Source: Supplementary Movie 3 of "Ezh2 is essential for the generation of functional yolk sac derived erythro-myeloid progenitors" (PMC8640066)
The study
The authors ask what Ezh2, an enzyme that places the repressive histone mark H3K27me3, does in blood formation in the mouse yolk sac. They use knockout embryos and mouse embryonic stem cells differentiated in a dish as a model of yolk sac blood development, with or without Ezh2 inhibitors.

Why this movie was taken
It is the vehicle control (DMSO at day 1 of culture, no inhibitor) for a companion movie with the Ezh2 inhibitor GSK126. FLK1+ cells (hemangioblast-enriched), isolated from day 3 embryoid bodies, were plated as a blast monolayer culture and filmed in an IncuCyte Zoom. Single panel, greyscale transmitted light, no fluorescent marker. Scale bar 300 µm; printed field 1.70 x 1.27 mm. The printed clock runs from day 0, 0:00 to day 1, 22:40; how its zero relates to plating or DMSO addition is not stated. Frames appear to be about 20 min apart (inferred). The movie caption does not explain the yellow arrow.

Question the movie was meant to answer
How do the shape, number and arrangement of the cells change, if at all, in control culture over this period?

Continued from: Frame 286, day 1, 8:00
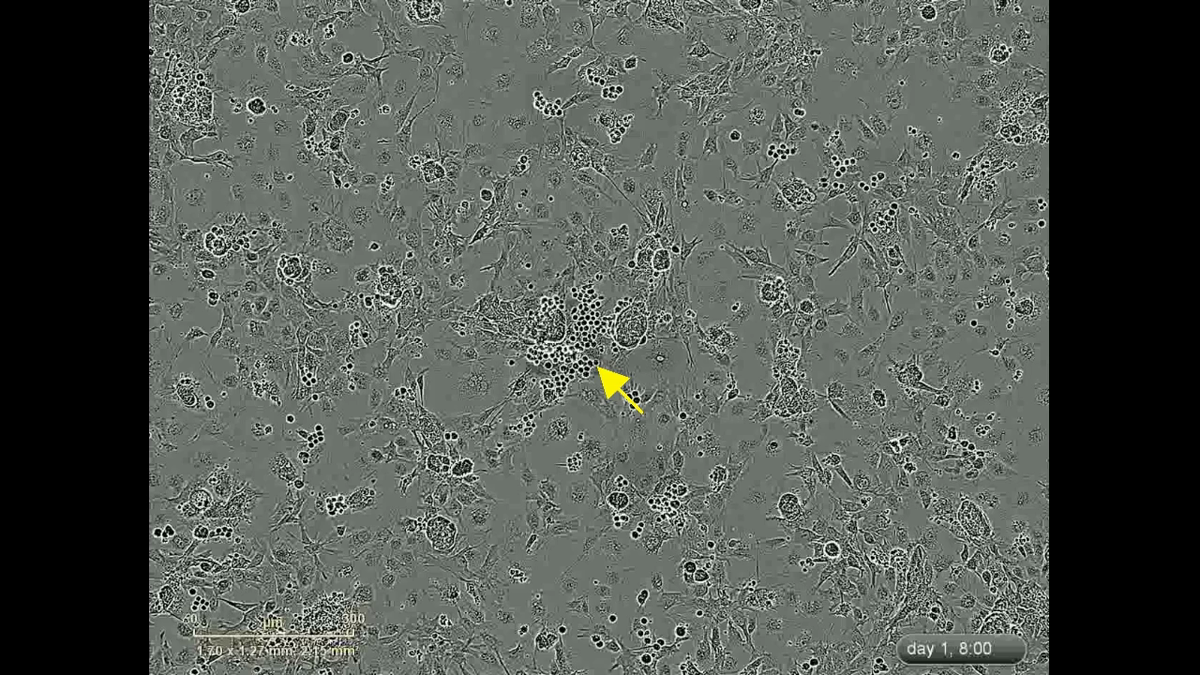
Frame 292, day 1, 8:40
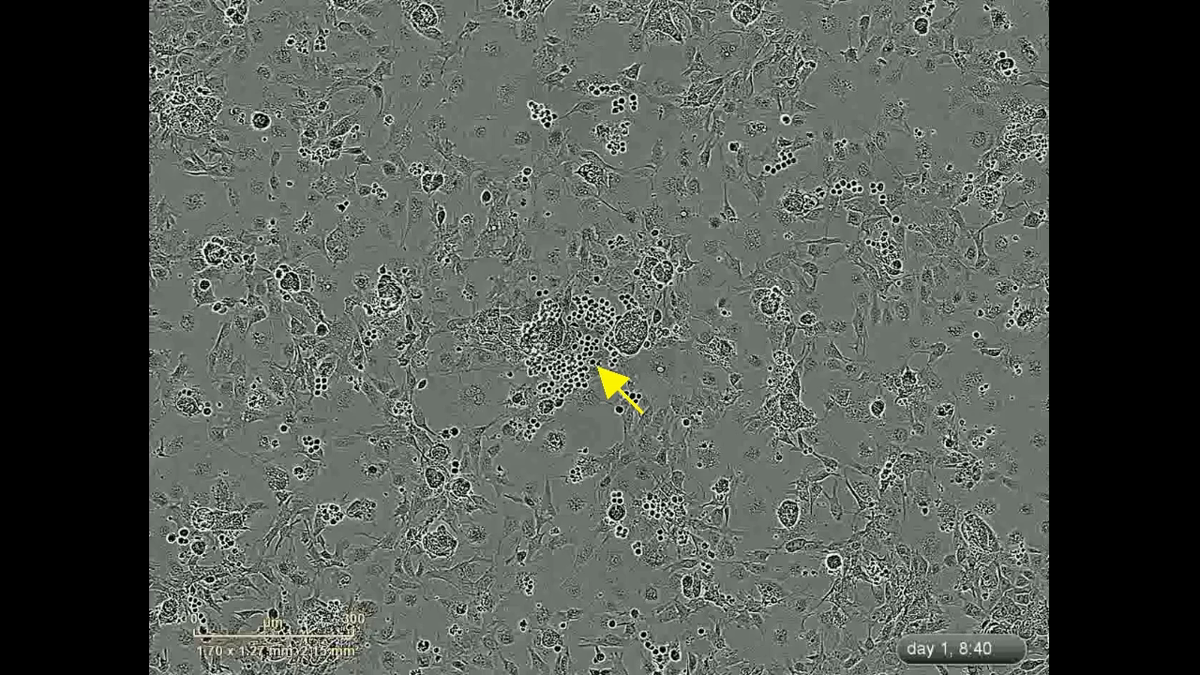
The blood-like cells of the arrowed colony are again rearranging more than multiplying. The nearly continuous layer seen at 8:00 holds through 8:20, then partly parts by 8:40: the upper cells gather into a broader cap between the core and the neighbouring island, while the lower cells stay packed beneath the core, joined to the cap by only a few cells. The continuous layer was therefore a passing arrangement rather than a stable sheet. Opening within about 20 minutes fits weak, renewable contacts between mobile progenitors, although medium movement could also shift loose cells.

The core stays in place but loses some of its sharp edge, with round cells crowding its border. They may be emerging from it or simply resting against it. The island softens at 8:20, then tightens into a smooth oval, repeating its earlier fluctuation without detaching. The flat fan also remains joined to the core, so adherent cells persist beside the loosely held ones. Smaller round-cell groups elsewhere repack without obvious expansion.

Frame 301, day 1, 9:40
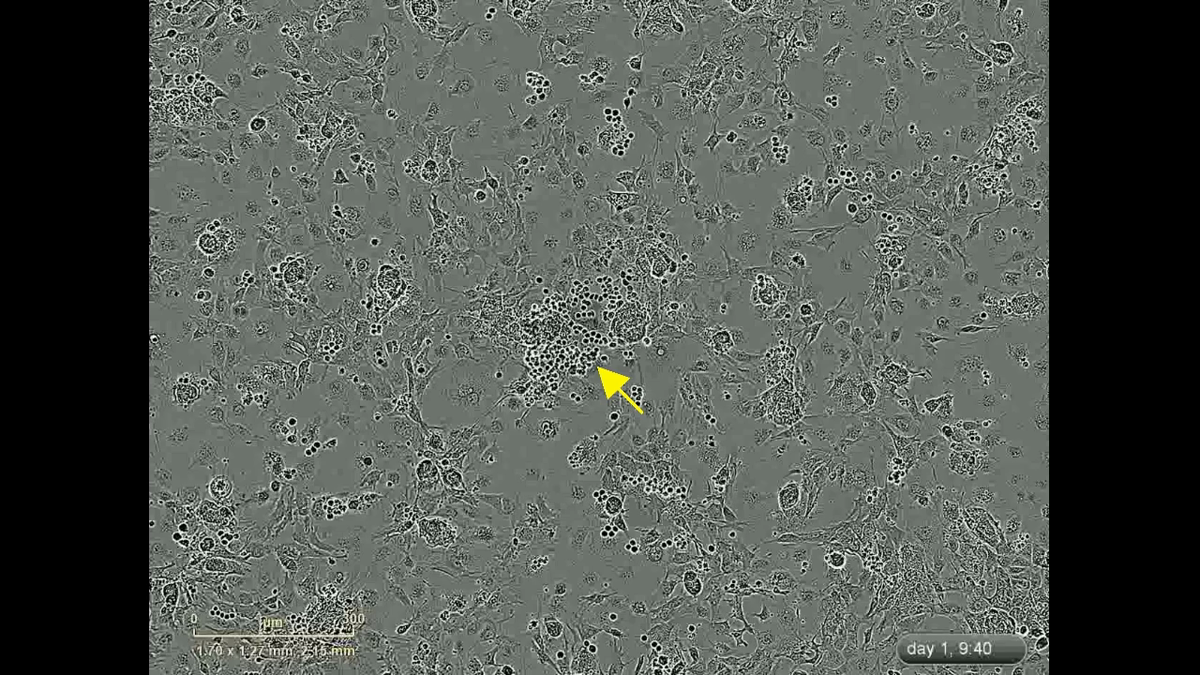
The blood-like cells of the arrowed colony are spreading over or out of its core, and the core loses its compact outline. It is still a dense, textured body at 9:00. By 9:20 separate round, refractile cells occupy much of its area, and by 9:40 only a smaller textured patch remains among them. Its cells may be loosening their contacts and rounding, as expected in endothelial-to-hematopoietic transition, which partly revives my earlier reservoir idea. Progenitors climbing over a relaxed adherent core would look similar, so a real gain in number is not established.

The opening seen at 8:40 is partly bridged again: round cells reconnect the cap with the lower group, while a small clear space remains toward the island. This fits continually renewed, weak contacts. The island stays a sharp oval through 9:20, then its border softens, another fluctuation without detachment.

Flat cells still adjoin the core, and a thin cell process runs from the colony's lower end toward spread cells below, so adherent cells persist alongside.

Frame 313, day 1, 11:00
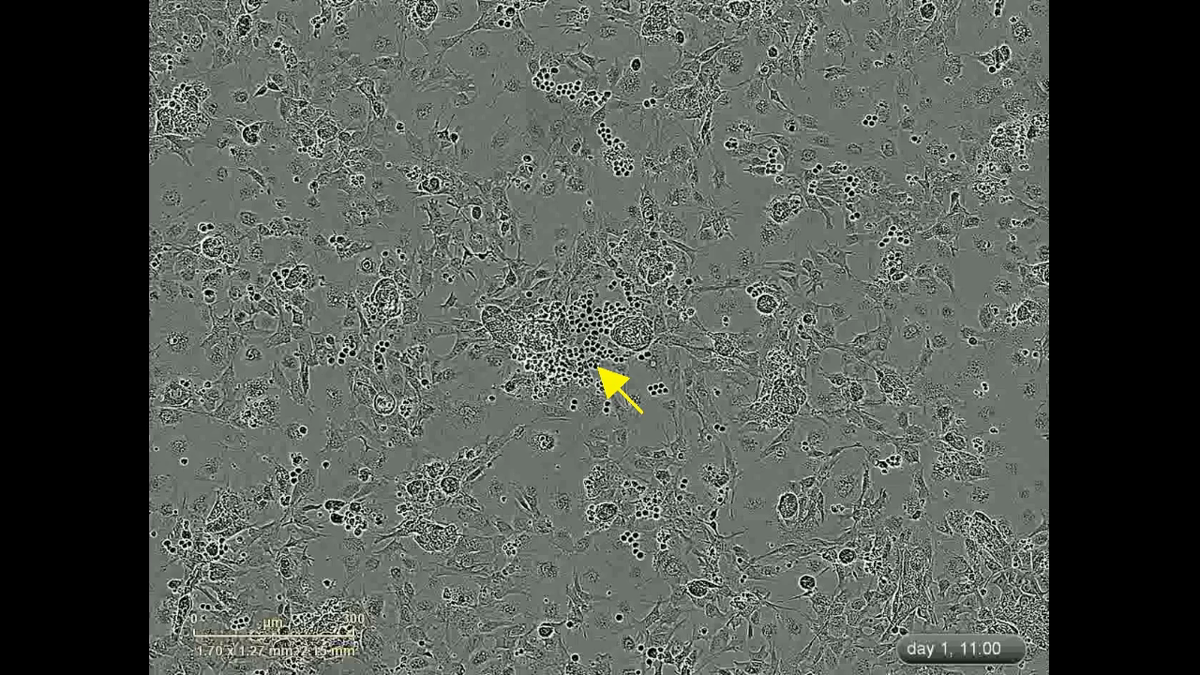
The adherent part of the arrowed colony tightens again while the blood-like cells beside it spread toward the neighbouring island. On the core's far side, some of the flat fan condenses into an oval body, hinted at by 10:00, less distinct at 10:20 and sharply bounded by 10:40-11:00, probably through actomyosin tension and cell-cell adhesion. The textured core also reappears at 10:00 and 11:00 after being partly obscured. This favours progenitors moving over a persistent adherent core, so the reservoir idea I revived at 9:40 looks weaker again.

The round cells pile up along the core through 10:40, then form a looser layer by 11:00 that fills much of the gap to the island, which is again a firm oval. Their total has not clearly risen.

Below the colony, an adherent cluster loses its upward strand and extends a tapering one toward the colony. Above, small round-cell groups link into a longer chain with more visible cells, through joining, emergence or division.

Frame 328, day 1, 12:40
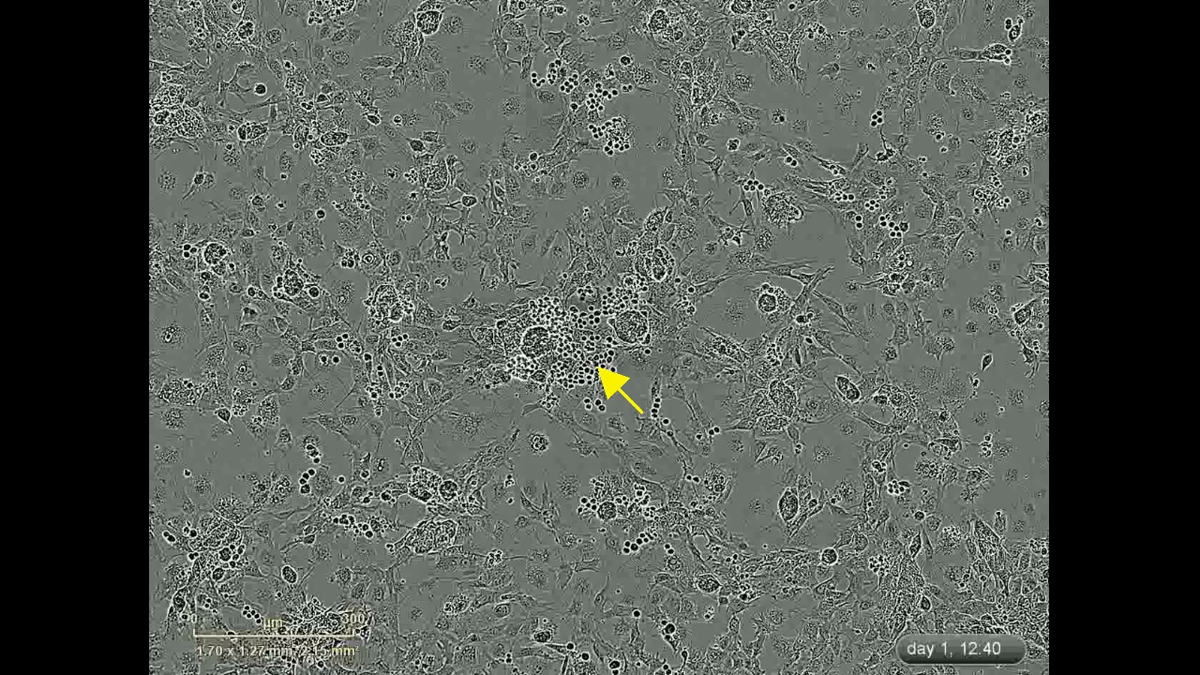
The arrowed colony's core contracts while blood-like cells come to surround it, which supports a cohesive adherent body beneath or among loosely held progenitors. The core is still a broad textured mass at 11:00-11:20, darkens and compacts by 11:40, and by 12:20-12:40 is a sharply bounded, roughly 60-70 µm ball, probably through actomyosin tension and cell-cell adhesion. Round cells now border most of it, including its upper side, and reach over the top of the neighbouring island. More of them can be seen separately by 12:40. Some may have been squeezed out or rounded up from the shrinking core, and division could add to them, but cells already beside it could simply have moved in or unstacked.

The layer between core and island opens around 11:40-12:00 and largely fills again by 12:40, as before. The oval body on the core's far side keeps its outline through 11:40 and has loosened back into spread cells by 12:00, so that condensation was transient.

Above the colony, the chain of round cells loosens into a broader group, again without clear proof of division.

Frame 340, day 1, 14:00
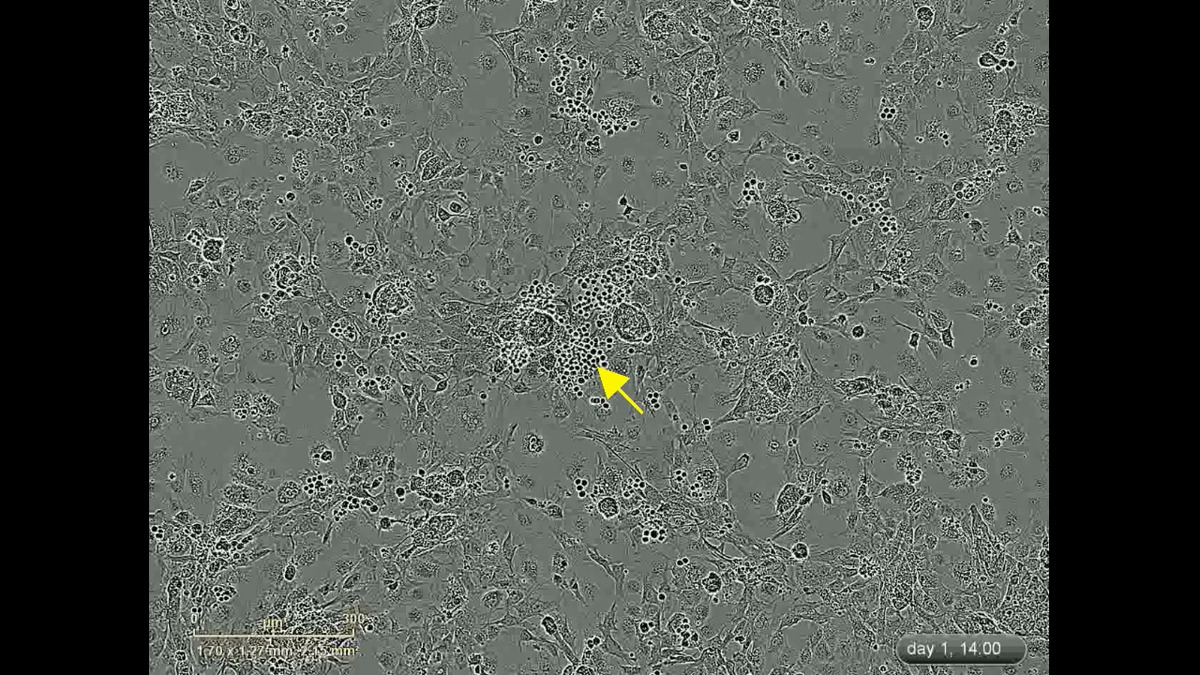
The arrowed colony's blood-like cells extend beyond the core and over the neighbouring island toward another adherent cluster, so the gathering now links three attached bodies. Round cells that only reached the island's top at 12:40 form a narrow bridge toward the upper cluster by 13:00, which broadens into a packed patch by 14:00. The upper cluster loses its sharp oval outline meanwhile. Its cells may be loosening and rounding in their own endothelial-to-hematopoietic transition, or progenitors from the colony may be arriving over it. More round cells are visible here, but division and unstacking could contribute.

The core and island remain compact while round cells shift around them, which supports persistent adherent bodies among loosely held progenitors. By 13:40-14:00 the cap over the core is partly separated from the new patch, while round cells below the core still connect toward it. On the core's far side, the oval body briefly reforms around 13:00-13:20, then loosens again, consistent with fluctuating tension.

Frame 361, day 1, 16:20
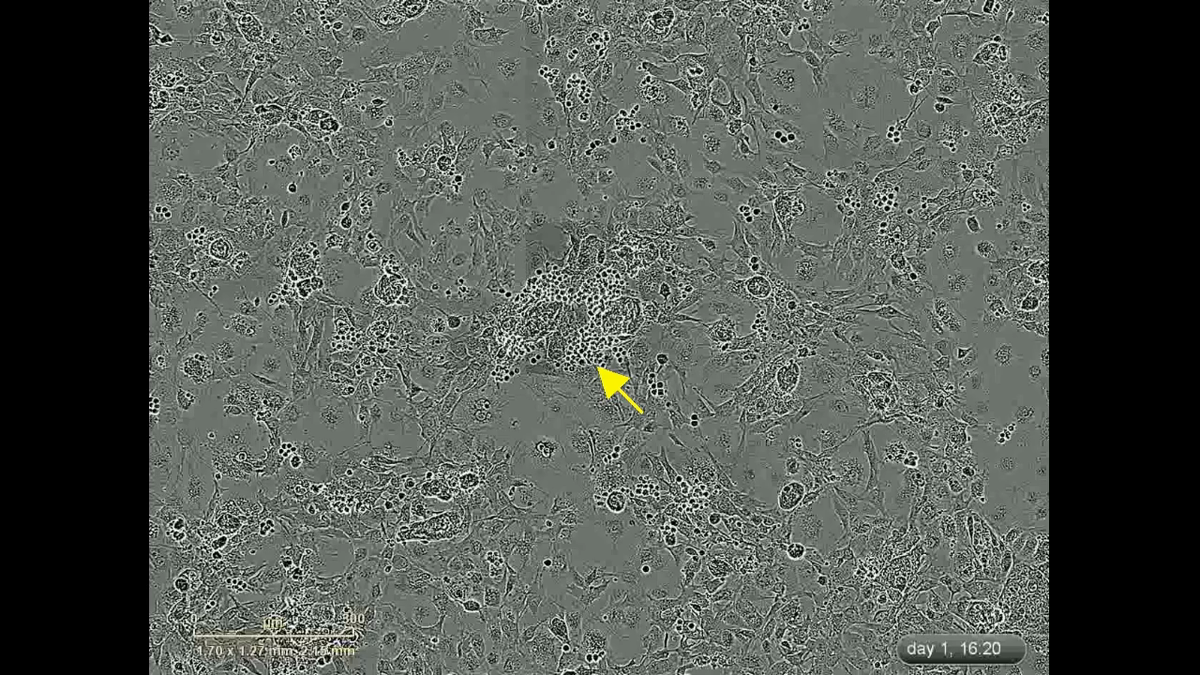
The blood-like cells of the arrowed colony draw back from the upper cluster, most of them into a broad cap over the core and the top of the neighbouring island, while two smaller groups stay below the core. At 14:00 they trail to the upper cluster and well below the core. By 16:20 the patch on the upper cluster has thinned and the lower edge has pulled up. This is mainly redistribution by loosely held, mobile cells, without a clear rise in number.

The upper cluster reappears as textured, cohesive tissue from 14:40 as round cells shift off it, so my suggestion that it was undergoing its own endothelial-to-hematopoietic transition looks weaker; progenitors visiting its surface fits better. The core relaxes into a wider mass by 14:20-14:40, is a sharply bounded ellipse again at 15:40-16:00, and softens once more by 16:20, probably as contractile tension falls, returns and falls. Nearby patchy darkening hides some detail there.

Below the colony, an adherent cluster tightens into an elongated, sharp-edged body. To its right, scattered round cells gather into a denser group by 15:40 that persists, through joining, emergence or division, so round-cell accumulation is becoming less confined to the arrowed colony.

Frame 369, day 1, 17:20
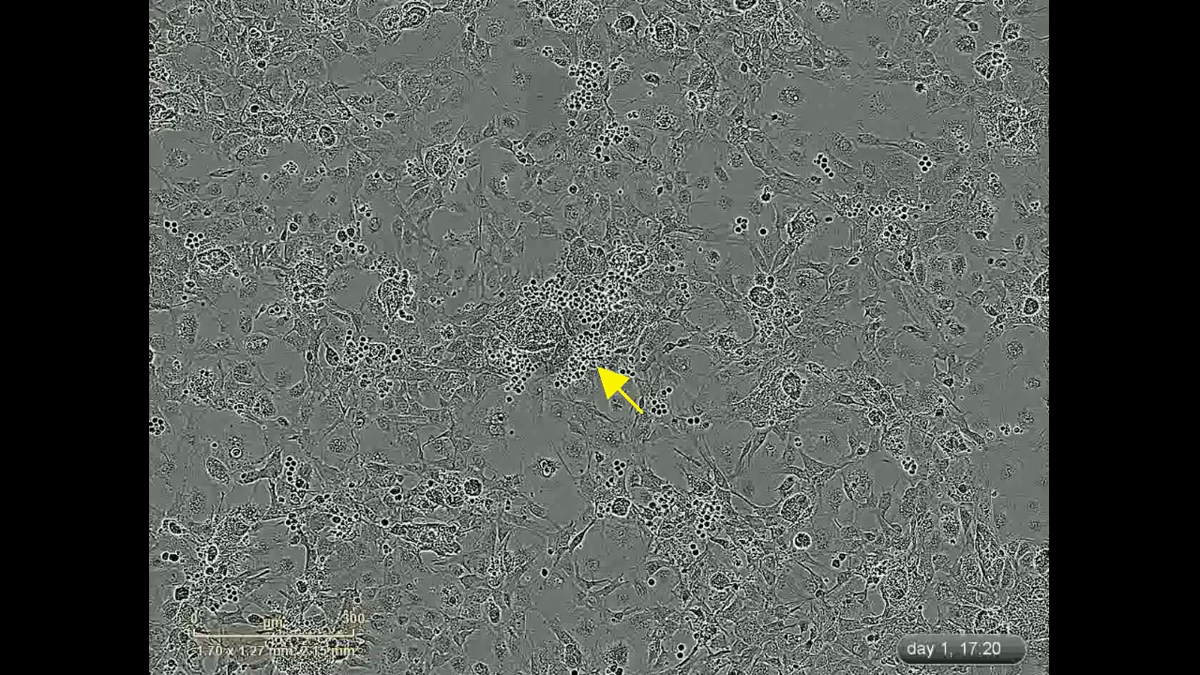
The arrowed colony's blood-like cells spread again along the adherent bodies they had gathered over, so the cap that dominated at 16:20 was another passing arrangement. From 17:00 round cells reach back toward the upper cluster, while only a narrowing neck between core and island still joins the cap to the lower group beside the island. Repeated regrouping within an hour fits mobile progenitors with weak, renewable contacts, and their total has not clearly risen.

The core regathers into a dense, rounded mass by 17:00, probably as contractile tension returns. Along its lower far side, a tight, bright clump opens into separate round cells by 17:20. These may be losing their last junctions late in endothelial-to-hematopoietic transition, though unstacking of already rounded cells would look the same. Flat tissue beside the upper cluster, just above the cap, condenses into a distinct oval by 17:20, while round cells still sit at the upper cluster itself, so tension fluctuates in yet another adherent patch.

The sharp-edged cluster below the colony shortens and widens by 16:40, then elongates again, so its tightening was also a fluctuation. The round-cell group to its right persists.

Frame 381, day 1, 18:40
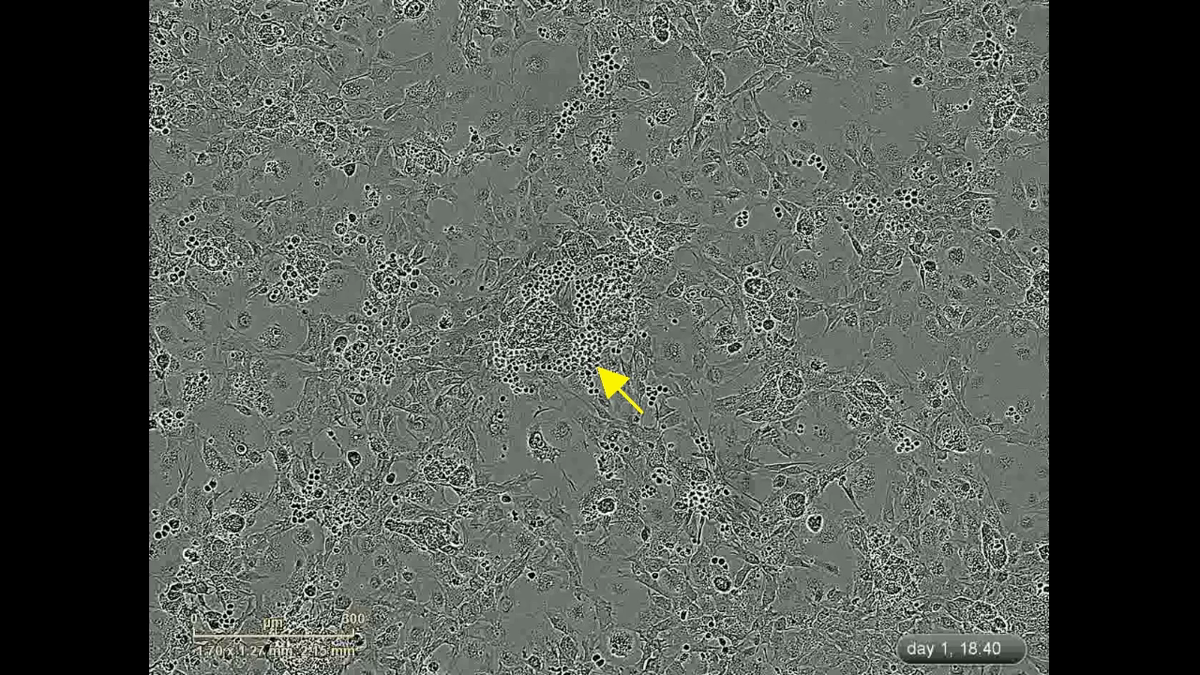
The arrowed colony's blood-like cells move from the upper cap down between and around the core and neighbouring island, so the core ends up nearly encircled. The narrow neck of 17:20 widens by 17:40-18:00, and by 18:40 the two lower groups, previously separate, join in a packed band beneath the core. A gap opens in the cap meanwhile, exposing elongated, flat cells by 18:20; this is the most direct evidence yet that progenitors rest on an adherent layer. The total has not clearly risen, although unstacking could hide some division or emergence.

The core and island stay attached, while the oval of tissue beside the upper cluster loses its outline by 18:40, so that condensation was transient.

Below and to the right of the colony, a loose round-cell group condenses by 18:20 into a tight, bright clump, with stretched cells drawn out beneath it by 18:40. Traction from adherent cells probably gathers it, rather than new blood emergence. Some round cells remain outside in small groups.

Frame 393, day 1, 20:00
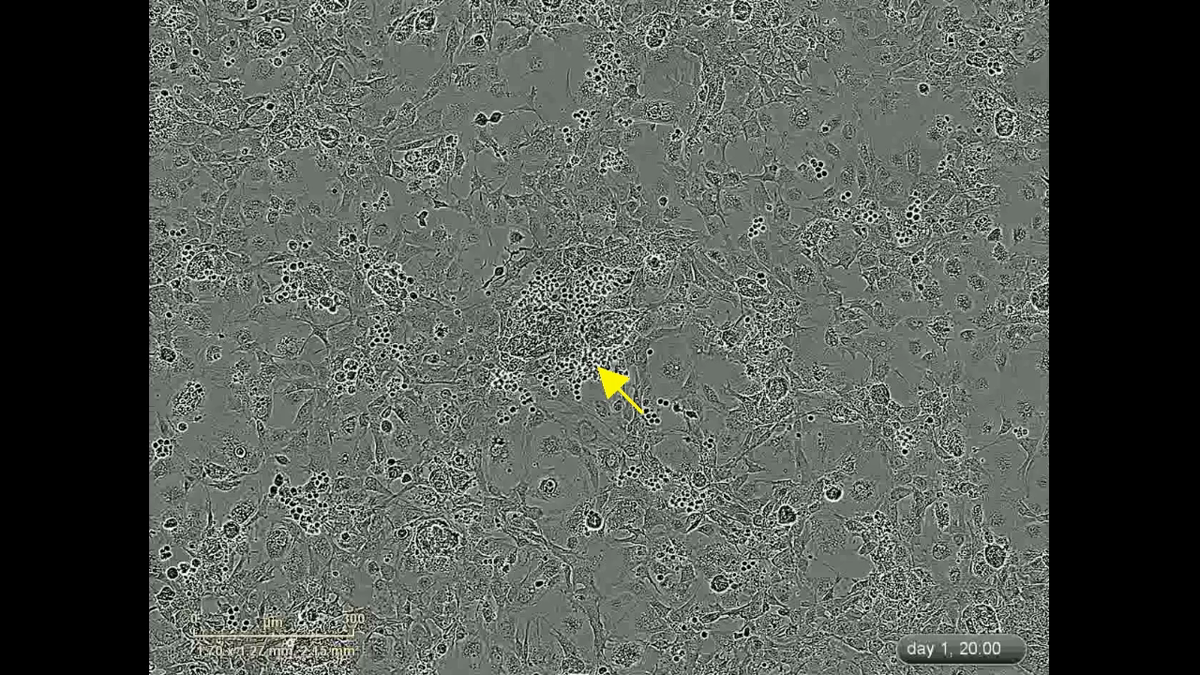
The arrowed colony's blood-like cells shift back toward the cap, reversing much of the downward movement of the previous interval without a clear rise in number. The gap over the flat cells persists through 19:20, narrows by 19:40 and is filled by 20:00. The packed band beneath the core breaks up over the same period, leaving a small bright clump and a few stragglers on its far side. The core's near-encirclement was therefore another passing arrangement, as expected for progenitors with weak, renewable contacts over an adherent layer. The core and island stay attached, with fewer round cells in the narrow channel between them by 20:00.

The tight clump below and to the right loosens into distinct round cells by 19:20-19:40, then extends in a chain toward the colony as its stretched cells become less evident. This fits traction easing on cells already present, though some new rounding or division is possible. The sharp-edged adherent cluster below the colony rounds up, another probable tension-driven change.

